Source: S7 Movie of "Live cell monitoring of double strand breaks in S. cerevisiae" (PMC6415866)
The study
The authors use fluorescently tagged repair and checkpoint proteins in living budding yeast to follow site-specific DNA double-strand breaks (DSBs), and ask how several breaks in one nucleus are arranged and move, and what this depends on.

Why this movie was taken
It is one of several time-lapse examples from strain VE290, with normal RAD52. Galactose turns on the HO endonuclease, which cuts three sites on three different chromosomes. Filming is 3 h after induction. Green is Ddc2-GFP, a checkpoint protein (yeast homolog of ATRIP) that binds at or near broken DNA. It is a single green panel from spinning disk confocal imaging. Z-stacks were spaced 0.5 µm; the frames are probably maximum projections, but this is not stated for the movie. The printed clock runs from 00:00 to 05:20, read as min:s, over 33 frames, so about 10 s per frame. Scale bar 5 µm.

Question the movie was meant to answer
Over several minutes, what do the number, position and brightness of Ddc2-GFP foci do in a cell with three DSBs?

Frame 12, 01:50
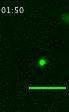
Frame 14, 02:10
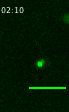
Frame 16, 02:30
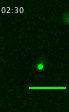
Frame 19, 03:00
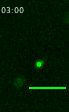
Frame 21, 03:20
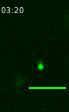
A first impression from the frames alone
The transient lobes may be one persistent central object that the bright damage site swings around. Seen: the dim side signal changes angle around the focus. It faces the original neighbour at 02:00-02:10 and 03:00, is roughly perpendicular to the scale bar at 03:20-03:30, and lies on the other flank at 04:00-04:20, with a trace at 05:00-05:20. By eye, each time it points back toward the middle of the area the focus explores, and its own position changes less than that of the focus. The notes treat these as separate lobes that come and go. Inference: one dim, fairly stationary body could explain them all, appearing as a lobe when the focus is off to one side and hidden when the two overlap. It could be a less resected break held by a loose link, or the dense middle of the unbound nuclear Ddc2 pool. The first would mean a lasting two-site arrangement that looks like one focus for most of the movie.

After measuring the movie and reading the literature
A dim second damage spot beside the focus
In one yeast cell with three broken chromosomes, a DNA-damage spot that looks single has a much fainter, compact companion about half a micrometre away, which stays near one place while the bright spot moves past it for about three minutes.

In this one cell Ddc2-GFP marks what looks like a single bright DNA-damage focus. The first reader proposed that the dim lobes beside it are one persistent, central object.

What cannot be tested comes first. No label identifies any break or the nuclear envelope, and only one projection exists. So the identity of the object, any anchor and any link stay open.

The lobe itself is real and mostly behaves as one body. From frame 14 to 31 the focus crosses from left to right and the lobe turns from its upper right, through above it, to its upper left. At one fixed place 17 of 18 frames beat simulated single spots, a lenient bar; 11 of 18 fit at least 10% better. A place learned in one half improves the other half by 8-17%; an offset travelling with the focus gives under 1%. Combined variance is 2.3 px² against 4.1 for the focus. Motion smear and simulated JPEG do not explain it.

Of the reader's two explanations, the nuclear pool is disfavoured. The body is as narrow as the focus, broader bodies predict worse, and the haze lies elsewhere and fades. A dimmer second Ddc2 site, about 0.53 µm away, is the best reading.

Several results go against the full claim. The place is not central but 0.47 µm to one side. The lobe is steadier only in x; in y it varies more than the focus, and its steps are as large. In frame 23 the place is nearly empty although the focus is far away. Frames 1-11 do not establish it. Steps of the two do not correlate, so a link is not shown. A real single-focus movie, S6, gave no fixed lobe, though a fixed place still helped by 2-3%.

Among five other movies, three show close unequal pairs, but none shows a fixed dim body with a moving focus.

The paper reports merging and separating foci, cites S4-S7 as constant in number, and infers that single foci hold three co-localized breaks. Counting used a threshold; that this could miss such a companion is my inference. The figures showing this experiment (Figs 1, 2, S1, S2, and Fig 6 for Ddc2-mCherry) do not plot it. A later Rad52 study asks the same question of clustered or fused breaks. This is one new example of a known kind, not a general rule.

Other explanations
1. Dense middle of the unbound nuclear Ddc2 pool (about 5%). Against: the body is compact, broad bodies predict held-out frames worse, and the haze lies to the left and falls from 18 to about 2 counts over background. For: a sigma-4 body still gives 7-9%, so a small diffuse part is not excluded.
2. Smear from motion during each z-stack (about 5%). Lobe direction matches the previous focus position weakly (mean cosine 0.34) and the next not at all (-0.16); a spot at either improves fits by 1.5-3.3%, against 13% for a fixed place.
3. JPEG, clipping or optical asymmetry (about 5%). Simulated JPEG gives no fixed lobe and a fixed asymmetry fails cross-prediction. The real optics and codec were not available.
4. Separate lobes that come and go, or a slowly wandering dim body (about 5-10%). Shuffling disfavours unrelated places, but frame 23 and the spread in y leave room for a wandering body.
5. Within the 'real second body' reading: two ends or sister copies of one DSB, a break held at the envelope or spindle pole, or a spontaneous lesion (the paper reports foci in 4.9% of undamaged wild-type cells). Together about 40% of it; not separable here. Anchoring is compatible with a separate DSB.
6. Stage drift would move both together; position correlations are 0.28 and 0.45, so some shared motion is possible, but it cannot make the changing angle.

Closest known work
PMC6415866 (source, opened) is nearest: same strain and marker, two or three foci that coalesce and separate, some unequal. It does not track a companion below resolution or relative motion. PMC7924958 (opened passages): asks whether two DSBs cluster without merging or fuse; Rad52 foci from 2 DSBs are about twice the volume, favouring fusion. Differs: Rad52, super-resolution, no fixed-plus-moving Ddc2 pair. PMC7000754 (opened passages): Rad52 droplets fuse into a repair centre. Differs: fusion of Rad52. PMC5113167 (abstract only): persistent breaks move to the pore or envelope. PMC4762649 (abstract only): MRX and Tel1 in DSB end-tethering. Left as new: one cell in which an apparent single Ddc2 focus is better fitted as a moving bright site and a dim, near-fixed site.

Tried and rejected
Fixed asymmetry of the focus (fails cross-prediction); smear toward previous or next position; diffuse nuclear pool; JPEG-made lobe; persistence from frame 1; central position. The shuffle p-value alone is not specific: it was 0.0 in S6 and S1 although the fitted second spot varied more than the focus, so I rely on held-out prediction plus lower variance. The 20 of 20 direction count in frames 12-31 is not used as main evidence because fitted lobe positions enter both sides. An impression that S4-S8 support single-focus cells in general was dropped: only S6 is comparable and it does not.

